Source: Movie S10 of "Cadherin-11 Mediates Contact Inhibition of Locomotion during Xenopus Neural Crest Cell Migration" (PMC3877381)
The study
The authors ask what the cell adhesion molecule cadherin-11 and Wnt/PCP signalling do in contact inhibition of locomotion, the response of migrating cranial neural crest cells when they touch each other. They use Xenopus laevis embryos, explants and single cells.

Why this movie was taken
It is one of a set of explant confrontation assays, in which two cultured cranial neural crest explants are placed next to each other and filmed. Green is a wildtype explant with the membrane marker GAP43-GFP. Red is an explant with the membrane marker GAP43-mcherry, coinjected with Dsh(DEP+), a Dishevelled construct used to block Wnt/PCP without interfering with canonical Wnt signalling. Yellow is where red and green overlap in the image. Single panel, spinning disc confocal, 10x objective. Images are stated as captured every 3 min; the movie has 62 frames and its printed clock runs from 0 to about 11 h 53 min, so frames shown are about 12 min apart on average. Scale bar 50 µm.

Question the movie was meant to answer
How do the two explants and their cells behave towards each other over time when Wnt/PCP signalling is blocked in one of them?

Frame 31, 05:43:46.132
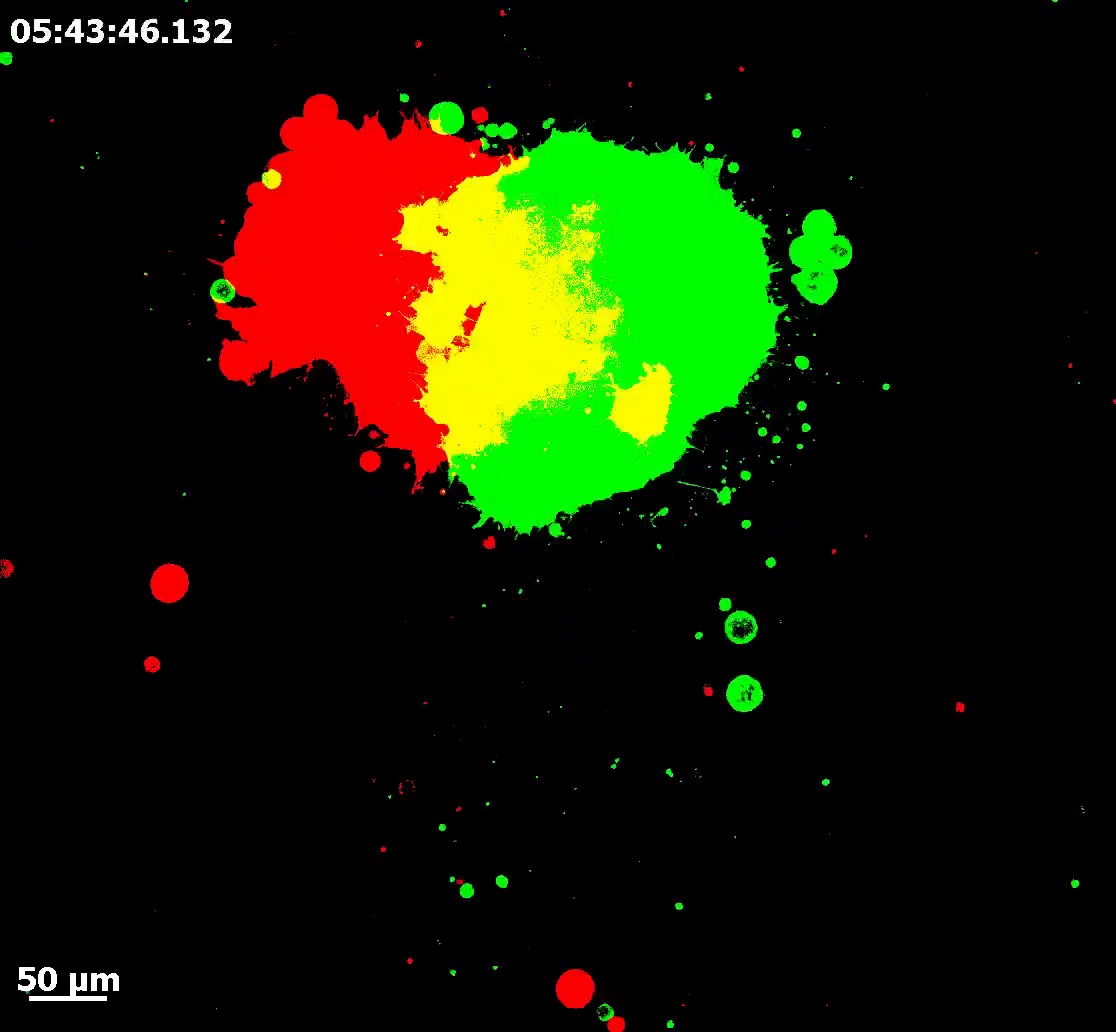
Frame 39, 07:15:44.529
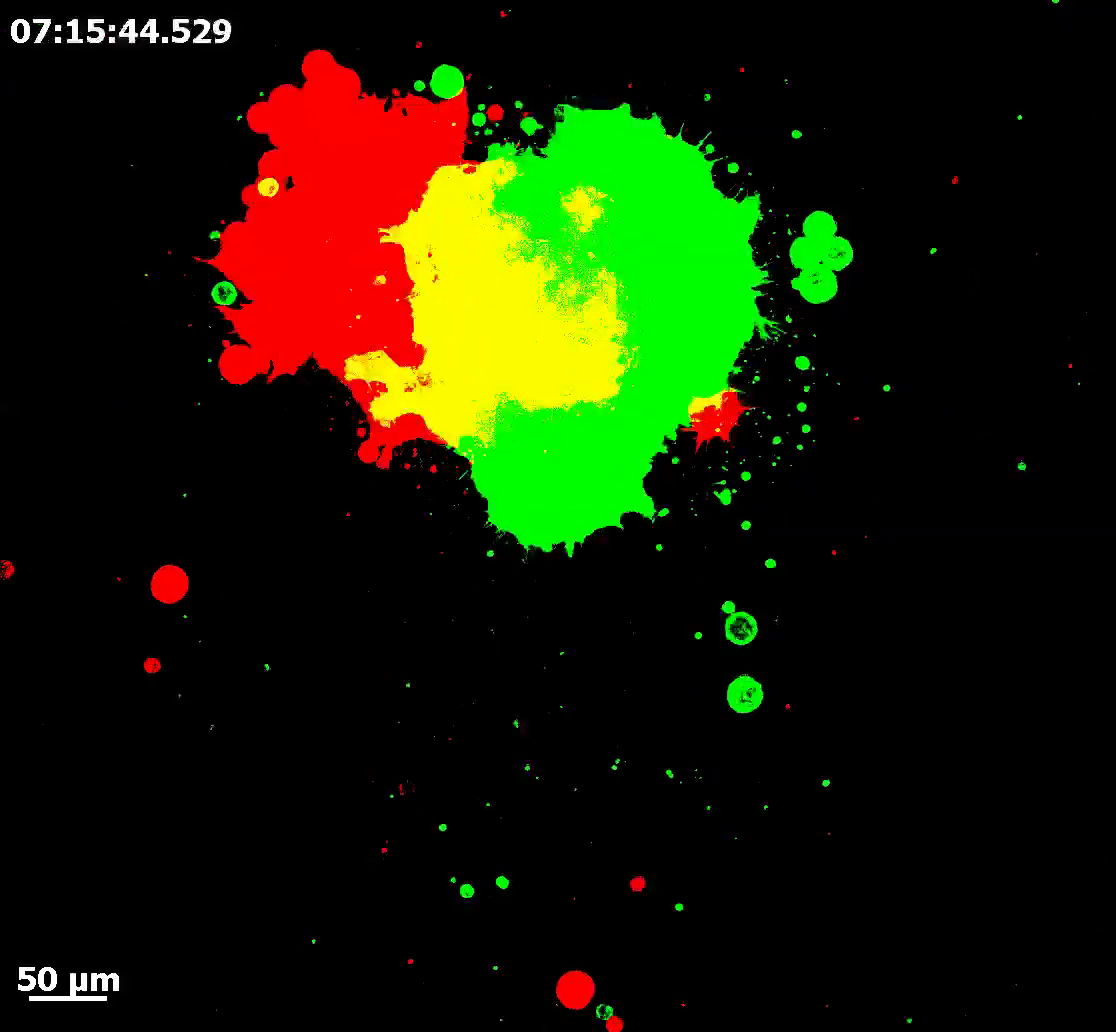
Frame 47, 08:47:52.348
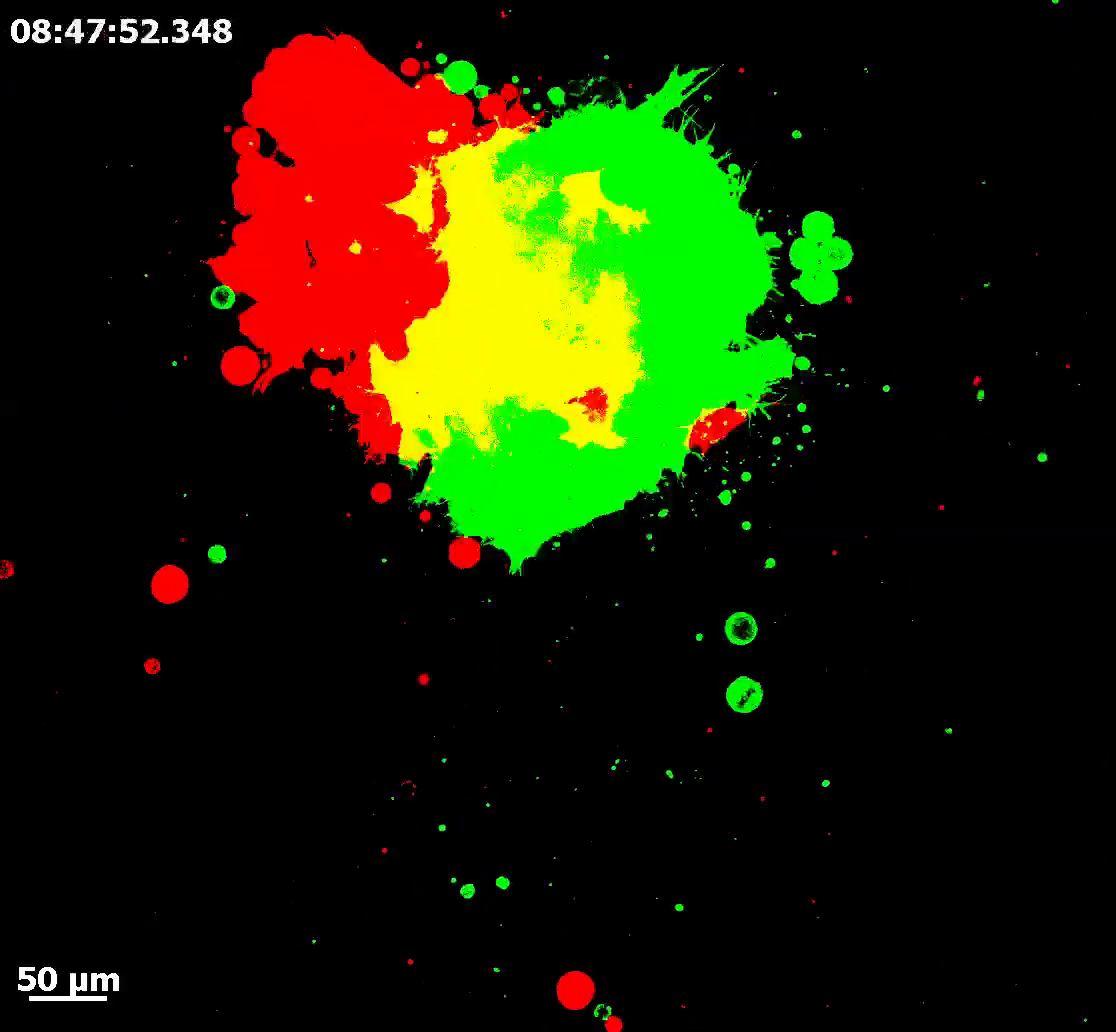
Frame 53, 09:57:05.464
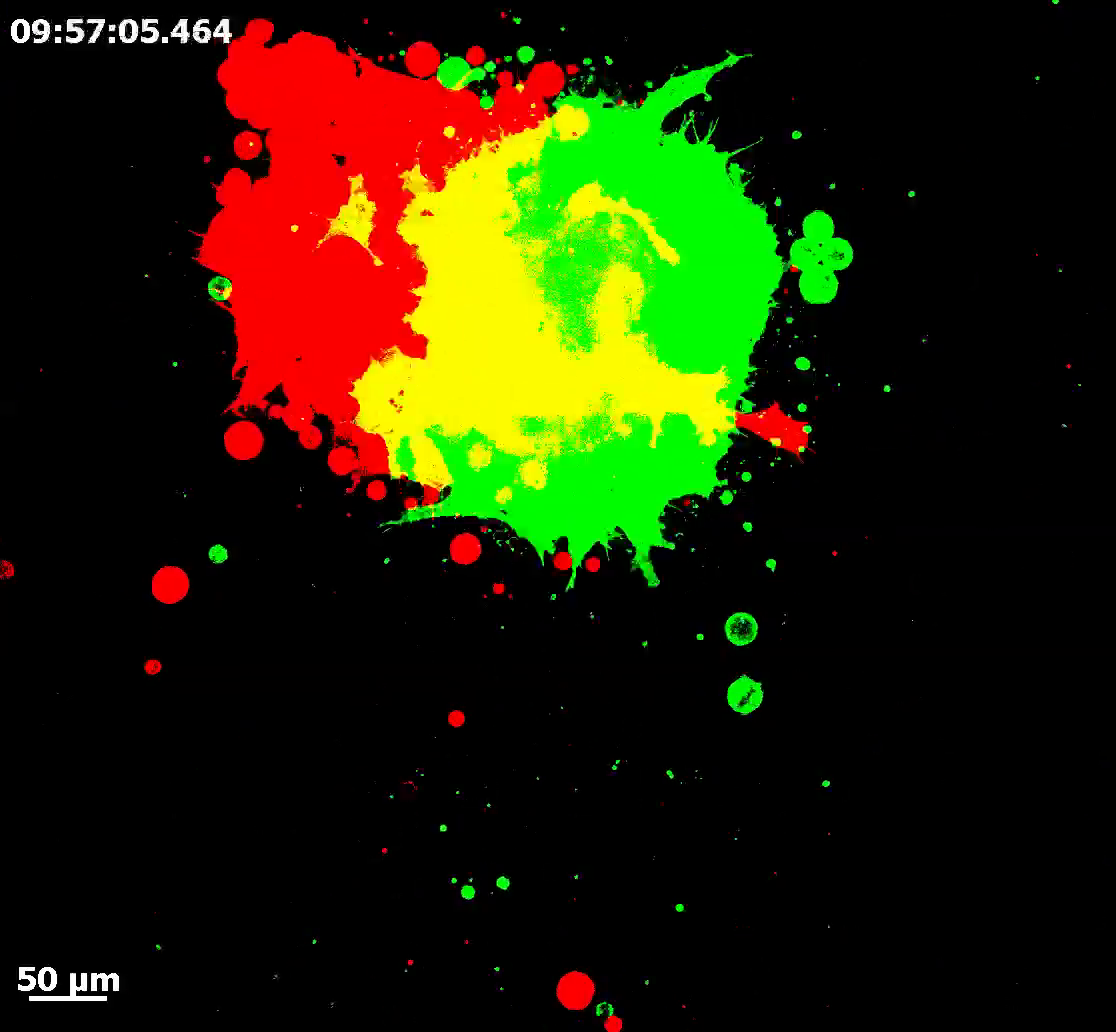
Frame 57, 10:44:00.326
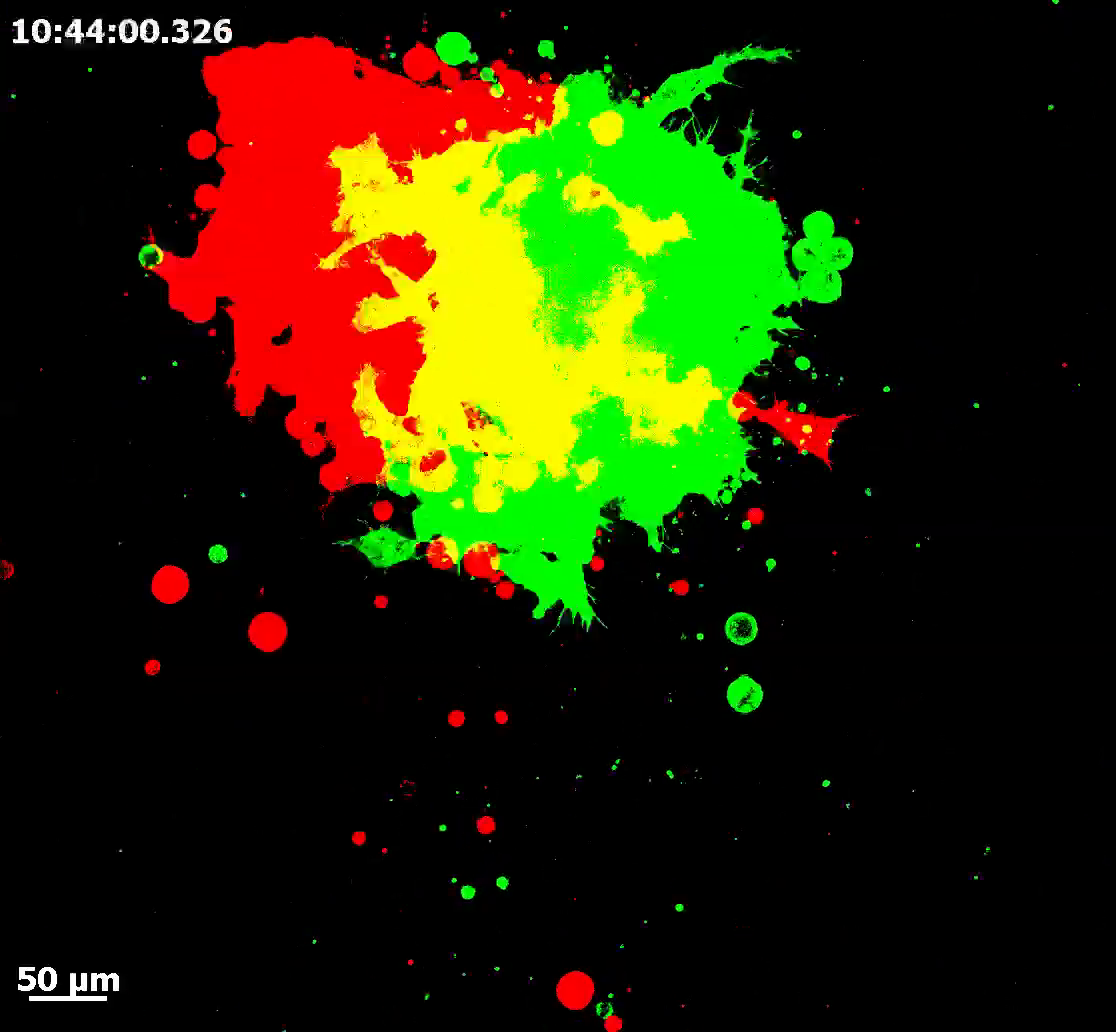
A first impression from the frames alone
A later Dsh(DEP+) arm follows the same route through the wildtype explant as the earlier breakaway group. Seen: the breakaway mCherry group leaves the corner of the shared zone at about 5 h 30 min and comes out at one place on the wildtype far edge by about 7 h. From about 9 h 10 min an mCherry arm grows from the same corner along nearly the same line and ends near the same exit, and the breakaway group then moves outward. The notes describe both events but not their shared path. Inference: the first group may have left a usable track of loosened junctions or deposited matrix. Alternatively, both used an existing seam between the main wildtype body and its lower lobe, where the outline is also concave. Either would make the mixing channelled rather than random.

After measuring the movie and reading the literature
Two mutant crossings share one route, perhaps chance
In one culture, a cell with blocked Wnt/PCP signalling and, more than three hours later, one of three later outgrowths of its parent tissue crossed the neighbouring normal tissue along the same line, but nothing shows that the first cell left a usable path.

The cause of the shared route cannot be tested here: there is no depth, no junction or matrix stain, and no second movie of this condition. What can be said is about one pair of events in one culture.

When Wnt/PCP is blocked, neural crest cells lose contact inhibition and the two explants overlap. A patch of mCherry cell separates from the lower-right corner of the overlap at f30 and comes out of the wildtype edge over f35-39. From its size (about 900-1400 µm²) and single spindle shape it is probably one cell, not a group. More than three hours after it separated, at f49-55, an arm of the main mCherry mass grows from the same corner. Its midline lies on average 3-8 µm from the first path, and 75-87% of its area falls in the band the first cell swept. After correcting for shift of the wildtype explant, 56-69% of the band is re-occupied at f53-55. The reader's observation is therefore confirmed in plan view.

Is it more than coincidence? The corner barely moved for hours before the arm grew, so a shared start is given. Of three later outgrowths, one took the earlier route; a spur from the same corner left the line and withdrew, and an upper arm grew elsewhere. Turning the first path about the corner gives mixed results. In the dish frame only 2 of 37 directions match as well, which speaks for a real alignment. After registration 11-47% do, depending on frame. The direction was also not the shortest exit. With one match chosen after looking, this is not evidence for a channel.

The proposed mechanisms fare modestly. A notch appears as the first cell arrives, but notches wander along this edge throughout, and it is almost straight when the arm gets there. A track predicts re-use. Detached islands occur in S7 and S9 but not in wildtype S5. None of three tracked islands was re-used lastingly, though one S9 track was briefly 26% re-occupied. Those movies perturb cadherin-11, so they bear only weakly on Dsh(DEP+). Attraction between arm and cell is possible, given known co-attraction.

Fig. 3D shows the first cell near the edge without comment; the text reports only the overlap index. Followers using a leader's path or deposited fibronectin is an established idea. I judge this a real coincidence of paths, most likely repeated advance from one corner, unresolved at n = 1.

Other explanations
1. Pre-existing seam between wildtype body and lower lobe (about 17%). FOR: the edge beside the route becomes notched at f33-36 (about 20-24 µm near row 410-430), and the lower border of the overlap runs in line with the route. AGAINST: the notch forms as the cell arrives; notches 12-38 µm deep wander along the lower-right edge in nearly all frames, so they do not mark one seam; when the arm arrives the edge is nearly straight at f53 (rows 380-460, x 719-753) and the deepest notch is 6 µm at f55. Junctions inside cannot be seen because green is saturated.

2. Track left by the first cell: matrix or loosened junctions (about 10%). FOR: order of events, tight overlap, 2 of 37 rotations as good in the dish frame. AGAINST: the band stayed unused for roughly 2-3 h, 2 of 3 later outgrowths went elsewhere, 0 of 3 island tracks in S7/S9 were re-used lastingly, and the dish is already coated with fibronectin (Fig. 3E). S7 and S9 perturb cadherin-11, so they argue only weakly about Dsh(DEP+).

3. Attraction of the arm to the breakaway (C3a co-attraction; about 10%). FOR: the arm ends 3-6 µm from the cell; co-attraction is established in Xenopus neural crest. AGAINST: wildtype cells surround the arm and should attract too. Not separable here.

4. Arm and cell at different depths, so the shared path is only a projection (about 3% as the full explanation). Cannot be excluded at 10x NA 0.45; it affects what "through" means, not the plan-view overlap.

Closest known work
Nearest opened: PMC3367809 (passages), models of neural crest chains in which trailing cells take a path of lesser resistance forged by a leader; it concludes this is not sufficient for persistence but can promote it. Same idea; differs as chains in matrix, not an arm inside another explant hours later.

PMC10198726 (passages opened): leader neural crest cells remodel fibronectin into a scaffold for trailing cells, chick plus model. Same track mechanism; different setting.

PMC8257581 (passages opened): MDCK cells deposit fibronectin/laminin footprints that direct later paths, on micropatterns, no opposing tissue.

PMC3272547 (passages opened): C3a co-attraction in Xenopus neural crest; supports rival 3.

PMC3877381 (opened, source): same movie, increased overlap after PCP block; no route analysis.

Left as new: only one plan-view coincidence of two crossings in one explant pair, cause untested. Other CIL papers (e.g. PMC8431534, PMC4683079) were seen only as search openings.

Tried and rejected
Stage drift: rejected on one debris ring. Saturation and missing depth: real limits, but do not create the plan-view overlap. Seam from green texture: not testable, green >219 at the 1st percentile of the track region in frames away from the notch. Persistent notch as seam marker: not supported. Random-rotation null: mixed, nominally 2 of 37 in the dish frame but 11-47% after registration. Island re-use in S7/S9: 0 of 3 lasting, 1 of 3 transient. Arm contact triggering the breakaway's exit: not shown, movement starts at a gap of about 28 µm and a similar excursion came earlier. Could not be run: depth, junction or matrix staining, a second Dsh(DEP+) movie, and two final literature searches (call limit), so absence in print is not claimed.

